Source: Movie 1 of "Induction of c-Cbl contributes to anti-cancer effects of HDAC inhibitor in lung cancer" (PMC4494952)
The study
The authors work on non-small cell lung cancer and test how WJ, a hydroxamate-based HDAC inhibitor they synthesised, affects lung cancer cells. They focus on the E3 ubiquitin ligase c-Cbl and on the receptor EGFR, a known c-Cbl target.

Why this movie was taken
To follow both proteins in live cells during treatment with 5 µM WJ. The cells are A549 human lung adenocarcinoma cells transfected with GFP-tagged c-Cbl (green) and RFP-tagged EGFR (red), with lysosomes labelled by LysoTracker (blue; 1 µM, 30 min). Time-lapse confocal microscopy, one merged panel. The printed clock runs from 0 to about 125 min over 26 frames, so about 5 min apart, although the methods say every 15 min for 2 h. Time zero is presumably the start of WJ treatment, but this is not stated for the file. No scale bar is visible in the frames supplied.

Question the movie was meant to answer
During WJ treatment, how are c-Cbl, EGFR and lysosomes placed relative to one another, and does the position or brightness of each signal change over time?

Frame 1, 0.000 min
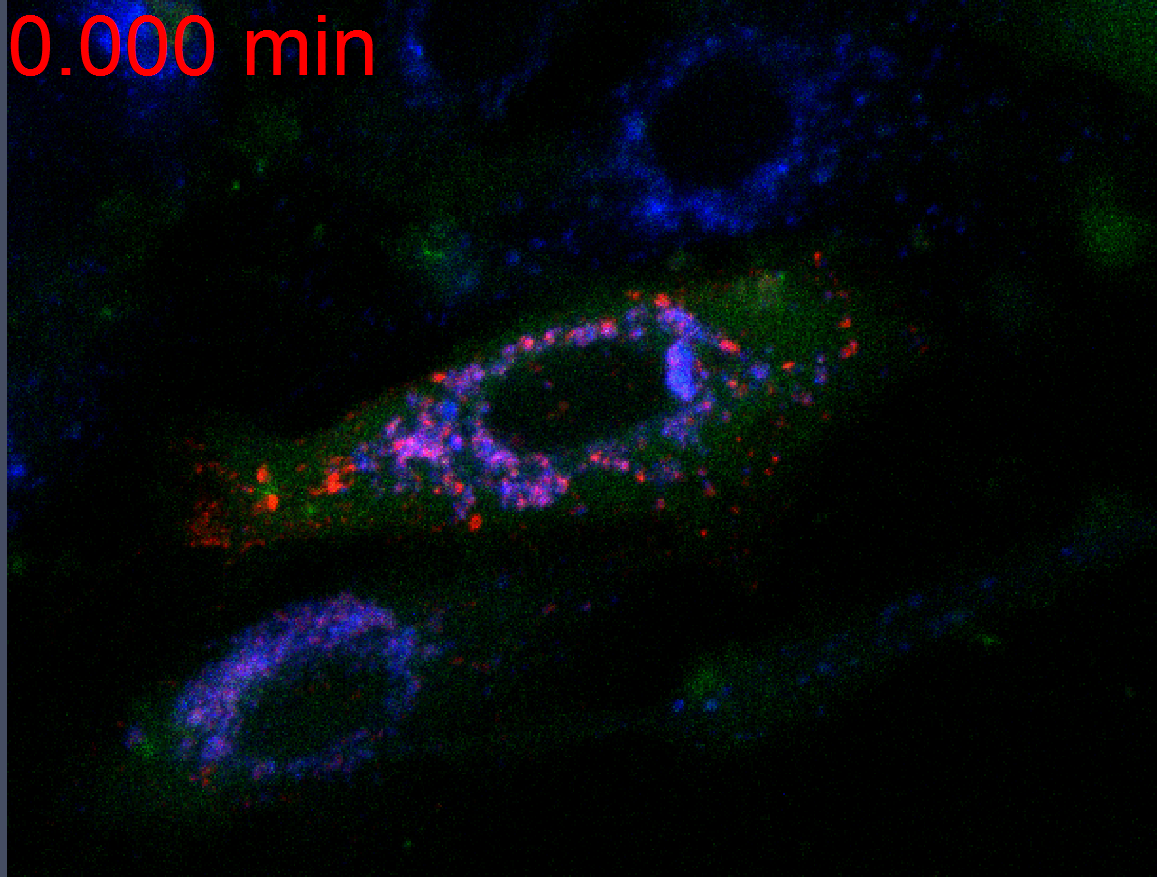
These A549 lung cancer cells carry EGFR, a growth-factor receptor whose signalling is normally ended by degradation. Once EGFR is activated, the cytosolic ubiquitin ligase c-Cbl is recruited to it and ubiquitinates it. The tag directs internalised receptor through early endosomes into multivesicular bodies, and then to acidic lysosomes for proteolysis; untagged receptor can recycle to the surface. The experiment asks whether the HDAC inhibitor WJ shifts this balance by changing where c-Cbl and EGFR sit, or how much of each there is.

At time zero the central cell expresses both tagged proteins. c-Cbl-GFP is mostly faint and diffuse in the cytoplasm, weaker over the nucleus, but two compact c-Cbl spots already sit in the tapered end, one of them wedged between EGFR puncta. EGFR-RFP is already largely intracellular, with no continuous plasma-membrane rim. Many EGFR puncta overlap LysoTracker-positive compartments crowded around the nucleus, while others, toward both cell ends, lack LysoTracker and are probably endosomes or patches near the surface. The neighbour below has weaker EGFR, mostly among its lysosomes. The one above has bright lysosomes and no EGFR signal at all, so LysoTracker does not leak into the EGFR channel and the overlap in the central cell is not simply bleed-through.

EGFR–lysosome overlap therefore exists at the start and cannot by itself be credited to WJ. RFP resists lysosomal proteolysis and accumulates there (PMC9385206), so some of this signal may be tag left from receptor already degraded.

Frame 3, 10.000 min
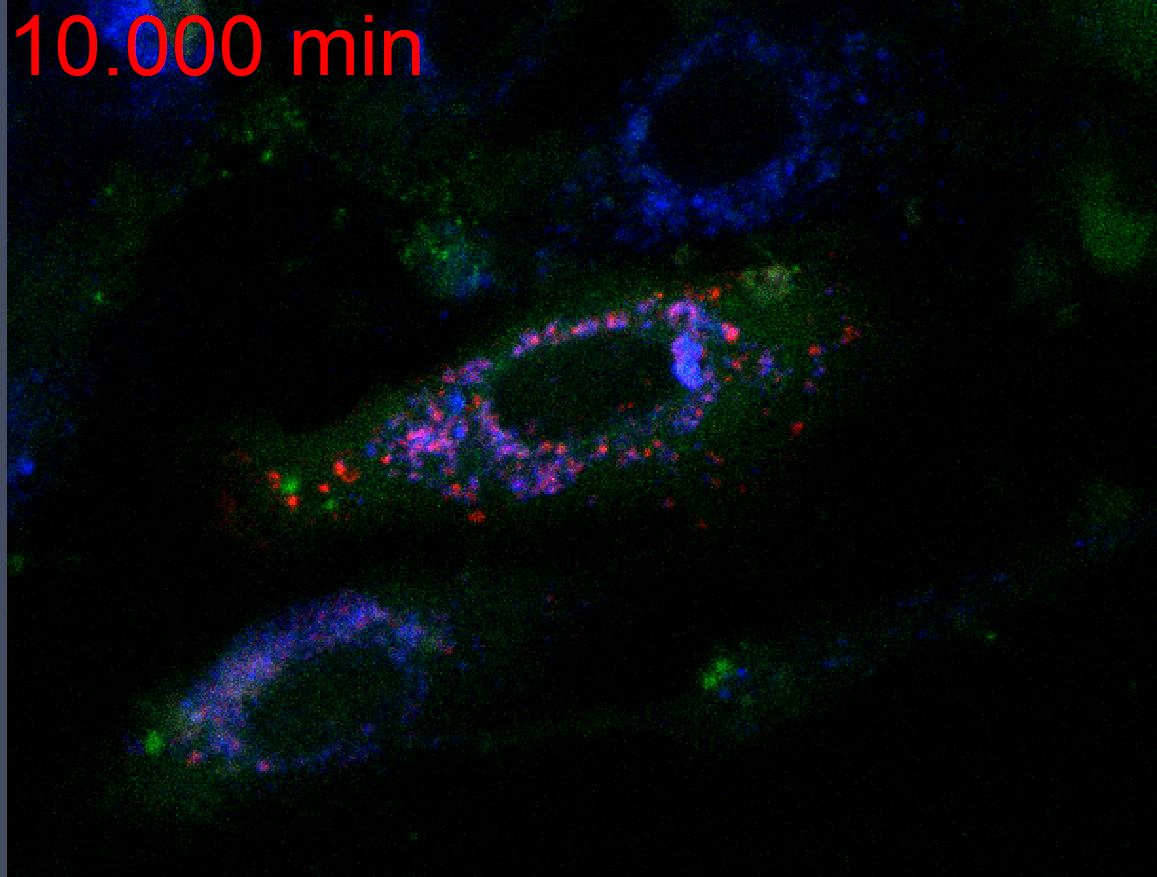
The central cell begins to draw in its tapered end, while its two c-Cbl spots brighten without clearly joining EGFR. Both spots stay beside EGFR-positive vesicles rather than merging with them, and the one nearer the tip roughly doubles in contrast. Similar spots brighten in neighbouring cells with little or no visible EGFR, so they need not be c-Cbl recruited to receptor; clustering on other membranes or aggregation is possible. Ten minutes is short for new transcription to raise c-Cbl, so local redistribution is likelier. A small focal shift could also bring the spots into the plane, because diffuse c-Cbl, EGFR and LysoTracker all dip together at 10 min.

The fine EGFR patch at the tip fades and its edge moves inward, farther than the nucleus does. The movement fits retraction, whereas the fading can be focal and need not mean that surface receptor was internalised. EGFR still overlaps the perinuclear lysosomes much as before, so net delivery to them is not evident yet. LysoTracker also dims in the untransfected neighbour, so that loss does not depend on the transgenes.

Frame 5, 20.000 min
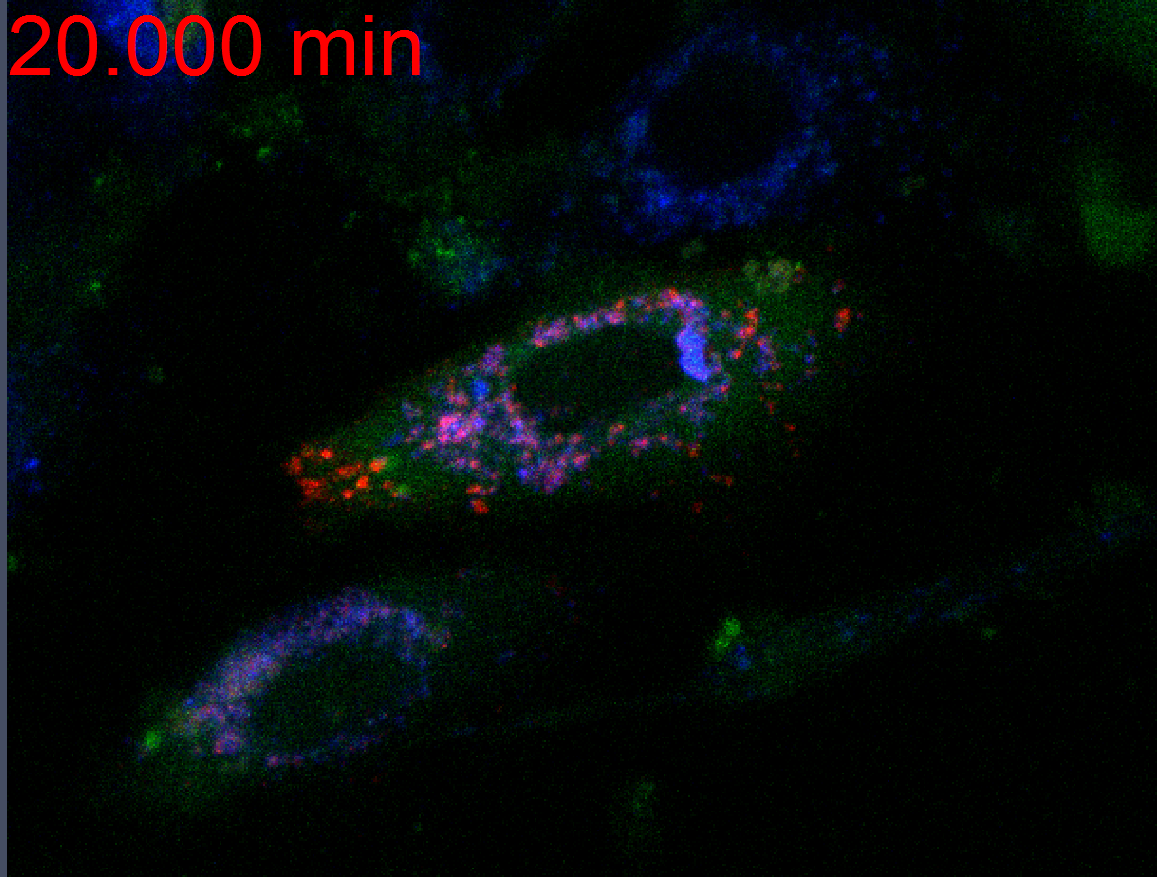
The central cell abruptly pulls in its tapered end, gathering EGFR into a tight group of puncta there. The tip's edge, already somewhat drawn in by 15 min, moves toward the nucleus by about a third of a nuclear length in the next five minutes, several times farther than the nucleus itself. The opposite end also draws in slightly, so the cell is by now roughly one-sixth shorter than at the start. A jump this fast probably reflects release of adhesions at that end, but adhesions are not labelled.

The EGFR patch at the tip is bright again at 15 min, so its dimming at 10 min was probably largely focal rather than internalisation. The crowded puncta are probably endosomes, or membrane folded by the shrinking tip. They still lack LysoTracker, so this EGFR is not visibly reaching acidic lysosomes, and the perinuclear overlap is much as before.

Both c-Cbl spots travel inward with the tip, as structures carried in its cytoplasm. They have lost the extra brightness of 10 min, and one now abuts and partly overlaps an EGFR punctum, which could be recruitment or chance crowding. The nucleus also covers a smaller area in the optical plane, as would be expected if the cell is thickening. Without an untreated cell, the retraction could be ordinary motility rather than a WJ effect.

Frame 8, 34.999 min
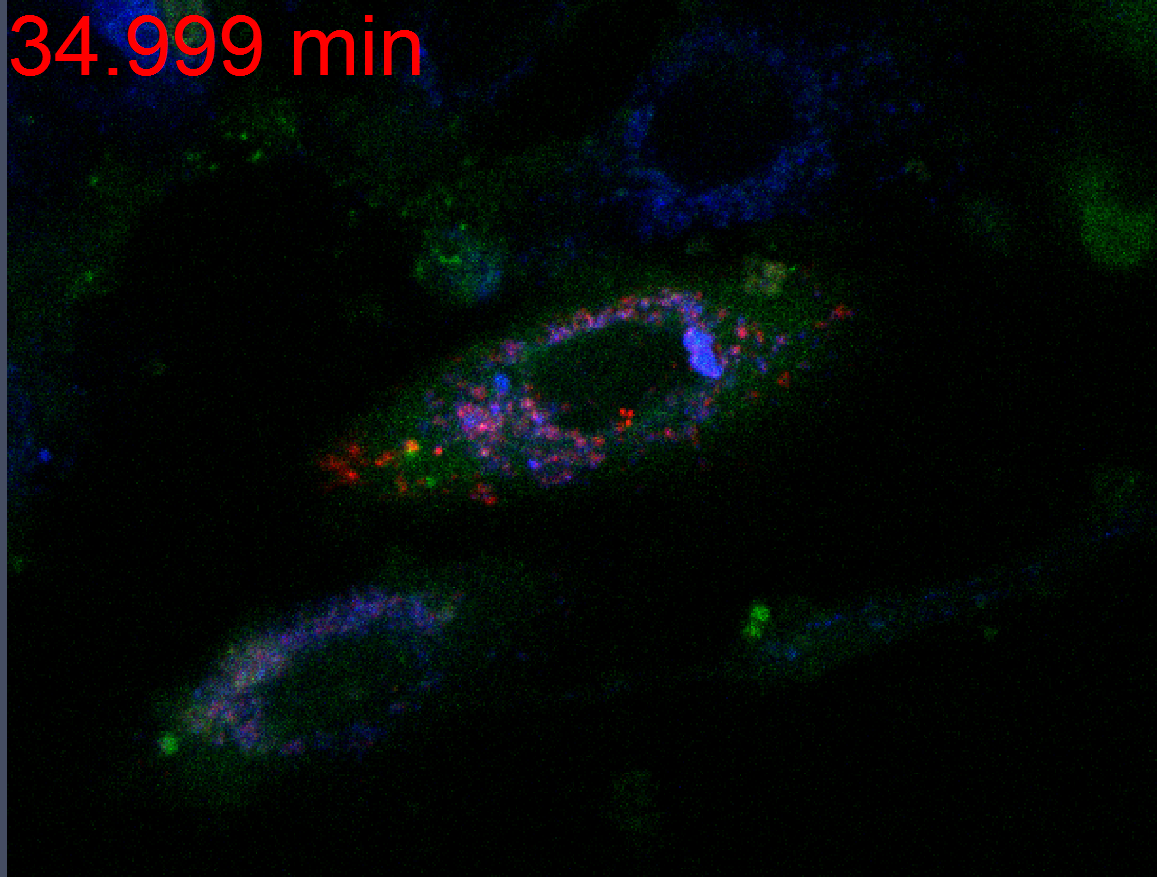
The central cell keeps withdrawing its tapered end, carrying EGFR vesicles inward. The tip edge advances more slowly than in the sudden step before 20 min, but still about three times as far as the nucleus, so the cell is shortening at that end. Its nucleus now covers about a quarter less area than at the start, while the untransfected neighbour's nucleus does not shrink. In other cells nuclear and cell spread areas fall together, and a flattened nucleus rounds up within minutes of detachment (PMC4177564), so this nucleus is probably rounding with its cell, although focus could contribute.

The two c-Cbl spots persist and move with the tip. One has an EGFR punctum against its side at 20, 25 and 30 min and coincides with a bright one at 35 min. This fits c-Cbl on an EGFR-bearing endosome, but the overlap is seen in a single frame among crowded puncta, and the second spot has little EGFR, so binding is not shown. The paired punctum lacks LysoTracker.

A separate EGFR cluster, just below the nucleus at 30 min, lies within the nuclear outline at 35 min. It is probably endosomes hauled along microtubules and passing over or under the nucleus.

EGFR and LysoTracker both look weaker at 35 min, but c-Cbl dips too, so a focal change on top of bleaching explains this at least as well as degradation. Perinuclear overlap persists without a clear increase.

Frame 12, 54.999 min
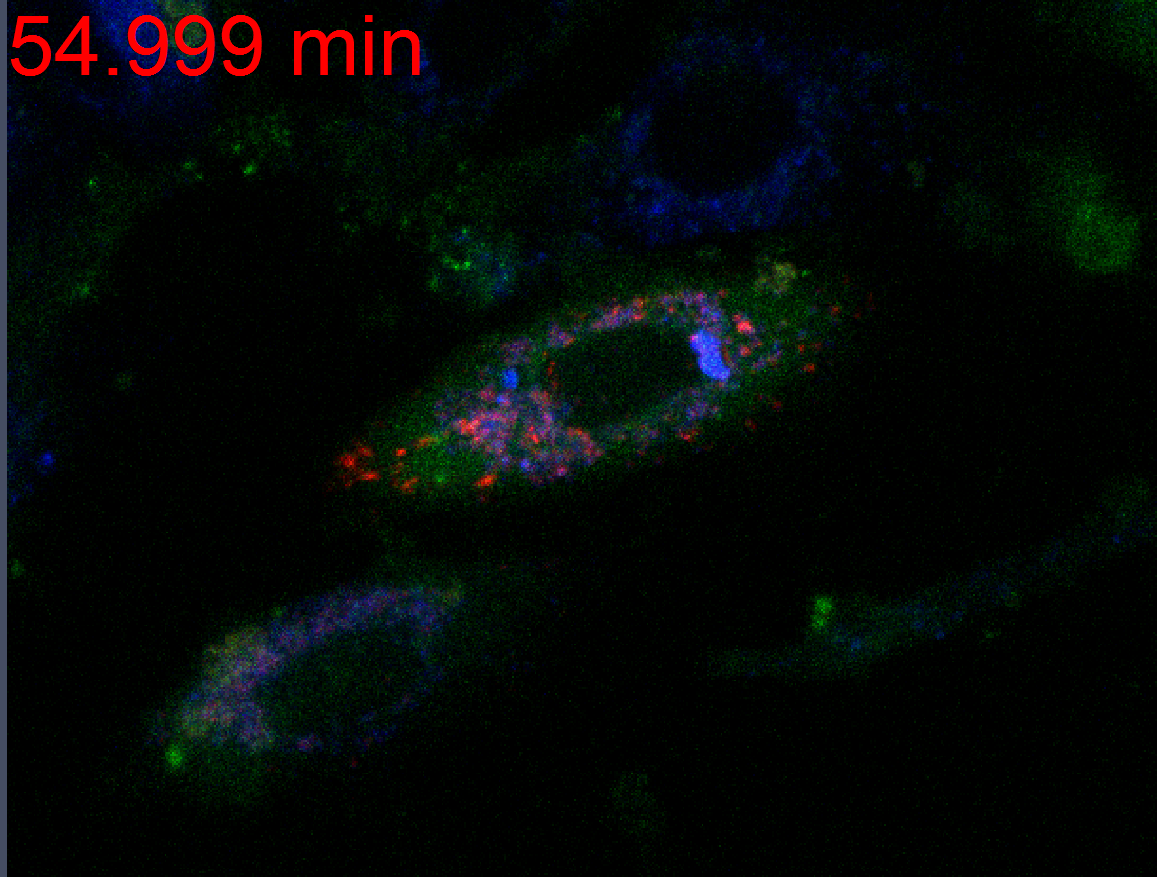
The c-Cbl–EGFR pairing behind the tip comes apart while the c-Cbl spot itself remains. At 40 min EGFR puncta lie beside the spot again, and by 45 min they are separate. Both c-Cbl spots are still recognisable at 55 min, having moved inward with the cell end. They have therefore lasted nearly an hour while EGFR vesicles rearranged around them. That fits stable c-Cbl assemblies or aggregates that EGFR vesicles pass close to better than c-Cbl recruited to one endosome and released, but the identity of the spots is unknown. A broader c-Cbl haze also builds around them, probably because the shortened cell end is thicker rather than because of new protein.

Retraction has slowed: the tip moves only modestly farther than the nucleus. The EGFR cluster over the nucleus has largely gone by 40 min, fitting mobile vesicles that passed through the focal plane. A neighbour's very thin trailing thread, which at the start reached toward the cell below, has also pulled back, and that lower cell is drawing in its own tail.

Tip EGFR still lacks LysoTracker. Some EGFR puncta in the perinuclear cluster stand out more, but LysoTracker looks weaker, in the untransfected neighbour as well, so dye loss is the simplest part of the explanation; arriving endosomes or deacidification are possible. Clear net delivery to lysosomes is still not visible.

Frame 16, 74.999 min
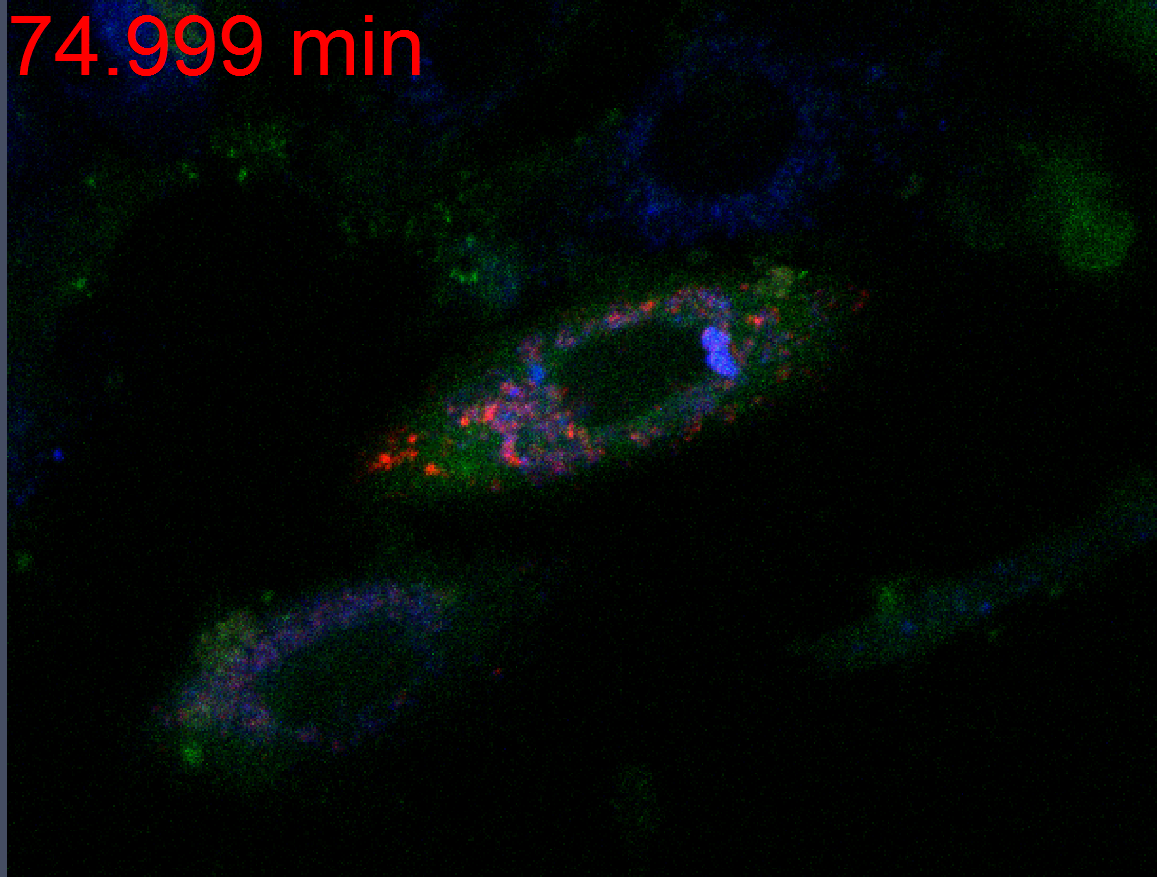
The central cell is now nearly at a steady length, and the main movement is of material inside its tapered end. The tip's edge creeps inward little more than the nucleus does, whereas the EGFR puncta shift toward the nucleus about twice as far as the nucleus itself and draw closer together. A thin process of a neighbour with no obvious EGFR withdraws much farther, carrying its c-Cbl spot along, and the lower neighbour continues to round up. Retraction therefore occurs in several cells and does not require high EGFR expression; WJ, imaging stress or ordinary motility could each drive it.

The tip puncta still lack LysoTracker: they are being gathered, rather than visibly delivered. At the edge of the perinuclear cluster, an elongated EGFR structure, partly overlapping LysoTracker, appears by 65 min and becomes more EGFR-rich by 75 min. It may be a tubule or aligned vesicles, and fusion is not resolved.

One of the two long-lived c-Cbl spots is last distinct at 60 min and then sinks into the haze behind the tip; the other is dimmer but still traceable at 75 min. Neither has gained a lasting EGFR partner.

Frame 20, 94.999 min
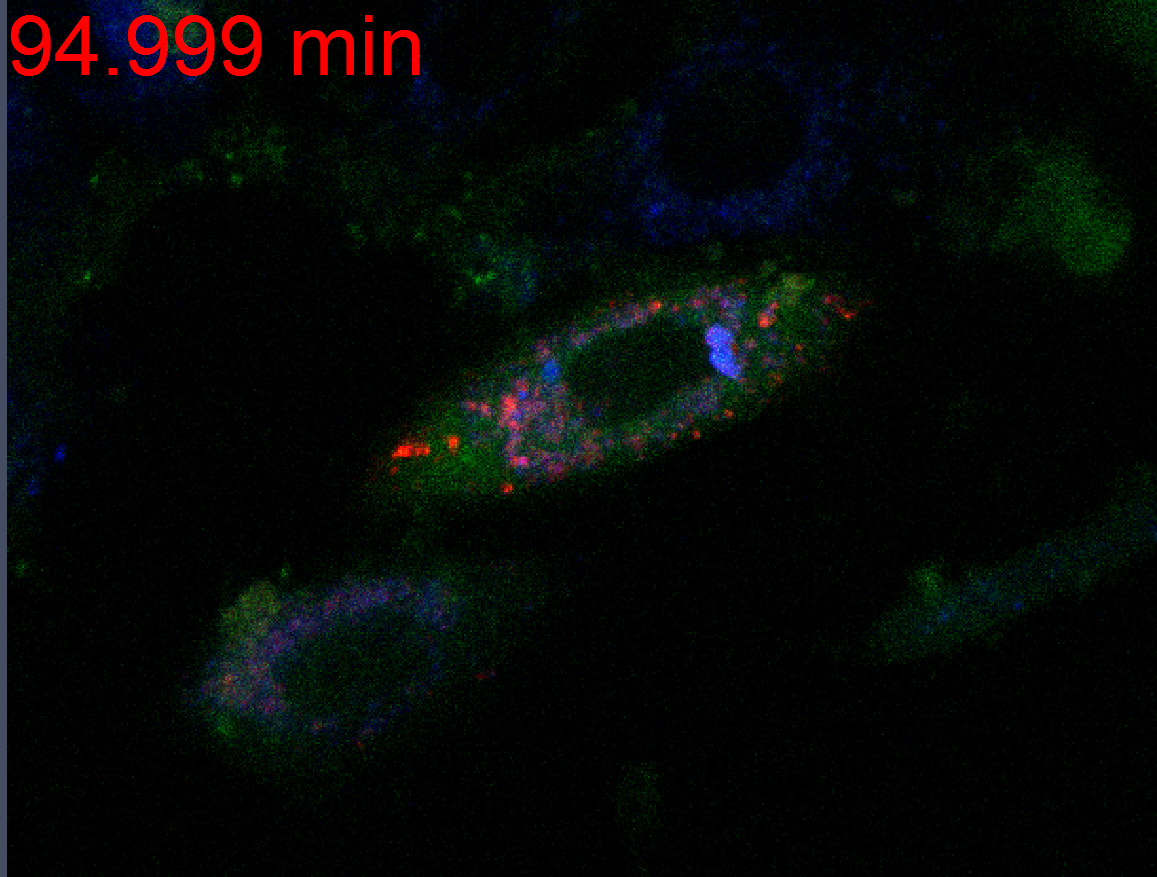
The central cell holds its length while its tapered end packs EGFR into a smaller space. The c-Cbl-filled edge of that end moves inward only as much as the nucleus does, so the cell is no longer shortening measurably, whereas the tip EGFR shifts toward the nucleus nearly twice as far as the nucleus itself. Scattered puncta draw into a short, dense bar with one bright punctum beside it. Crowding or clustering of endosomes, perhaps with some fusion, is likelier than new receptor. The bar still lacks LysoTracker, so compaction has not visibly become lysosomal delivery. At the opposite end, a few non-lysosomal EGFR puncta stand out more, probably through vesicle movement or focus.

The elongated EGFR structure I described at 75 min soon breaks up into separate puncta along the edge of the perinuclear cluster, which favours aligned vesicles over one stable tubule. Perinuclear overlap persists without a clear gain.

The remaining c-Cbl spot fades toward the level of the haze behind the tip, and c-Cbl does not concentrate on the EGFR bar. The neighbour's thin process keeps withdrawing, its c-Cbl spot becoming softer, and the lower neighbour has largely lost its pointed tail, so retraction still does not track visible EGFR.

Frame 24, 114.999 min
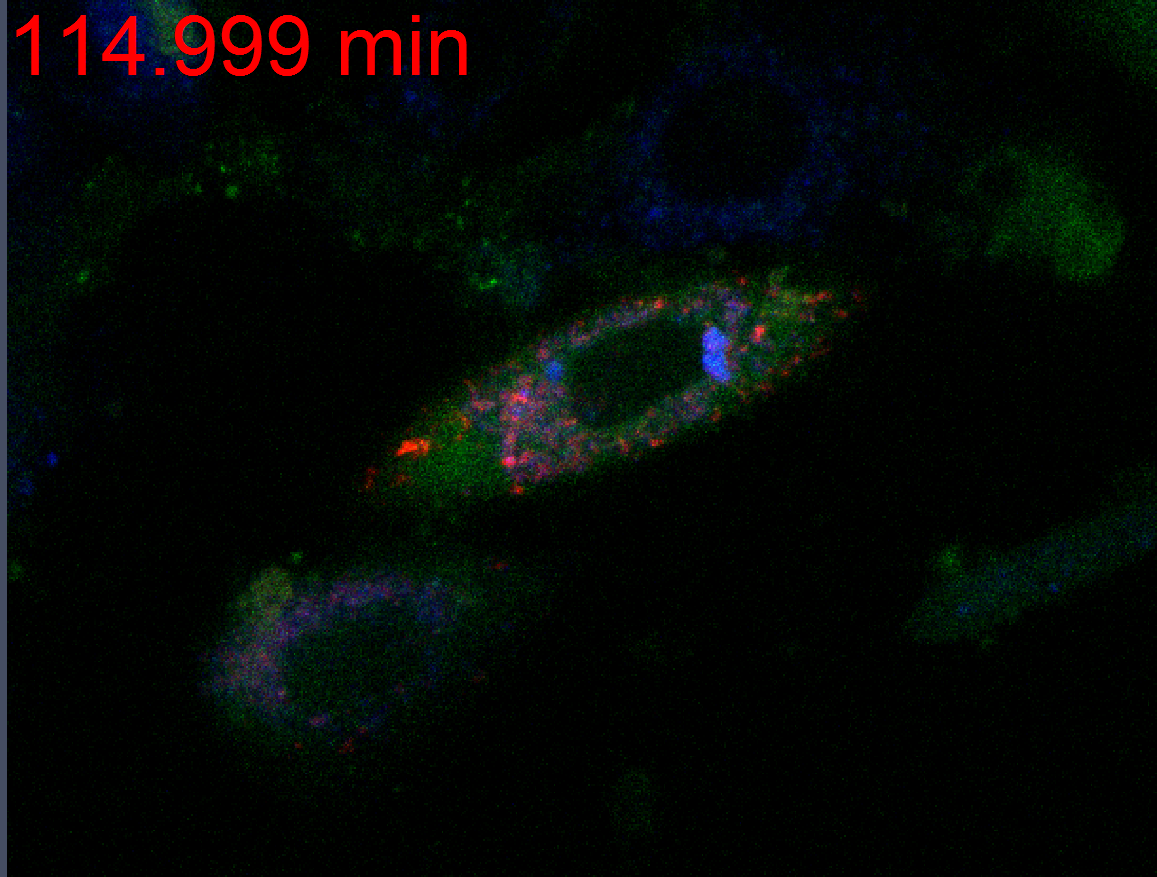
The central cell stays nearly still while its vesicles continue to rearrange. Its nucleus and main tip EGFR cluster hardly move. Faint EGFR puncta become clearer between that cluster and the very tip, but the c-Cbl-filled edge of the cell does not advance outward, so this is vesicle movement or focus within the existing tip rather than re-spreading. The neighbour's thin process meanwhile keeps withdrawing with its c-Cbl spot, so the cells are not retracting in step. That suggests each cell's own adhesion and motility set the timing, although a shared drug or light stimulus could still act on both.

The EGFR bar condenses into a compact cluster, probably endosomes bunching or fusing. The punctum beside it dims and drifts slightly toward the nucleus without visibly gaining LysoTracker, so transport, focus or bleaching could explain it. Perinuclear EGFR–LysoTracker overlap persists, with some bright puncta giving way to finer ones. The large LysoTracker-rich body across the nucleus shows no obvious EGFR gain. At the cell's other end, EGFR puncta rearrange, so trafficking continues.

c-Cbl behind the tip stays diffuse, at most slightly stronger, and does not gather on EGFR.

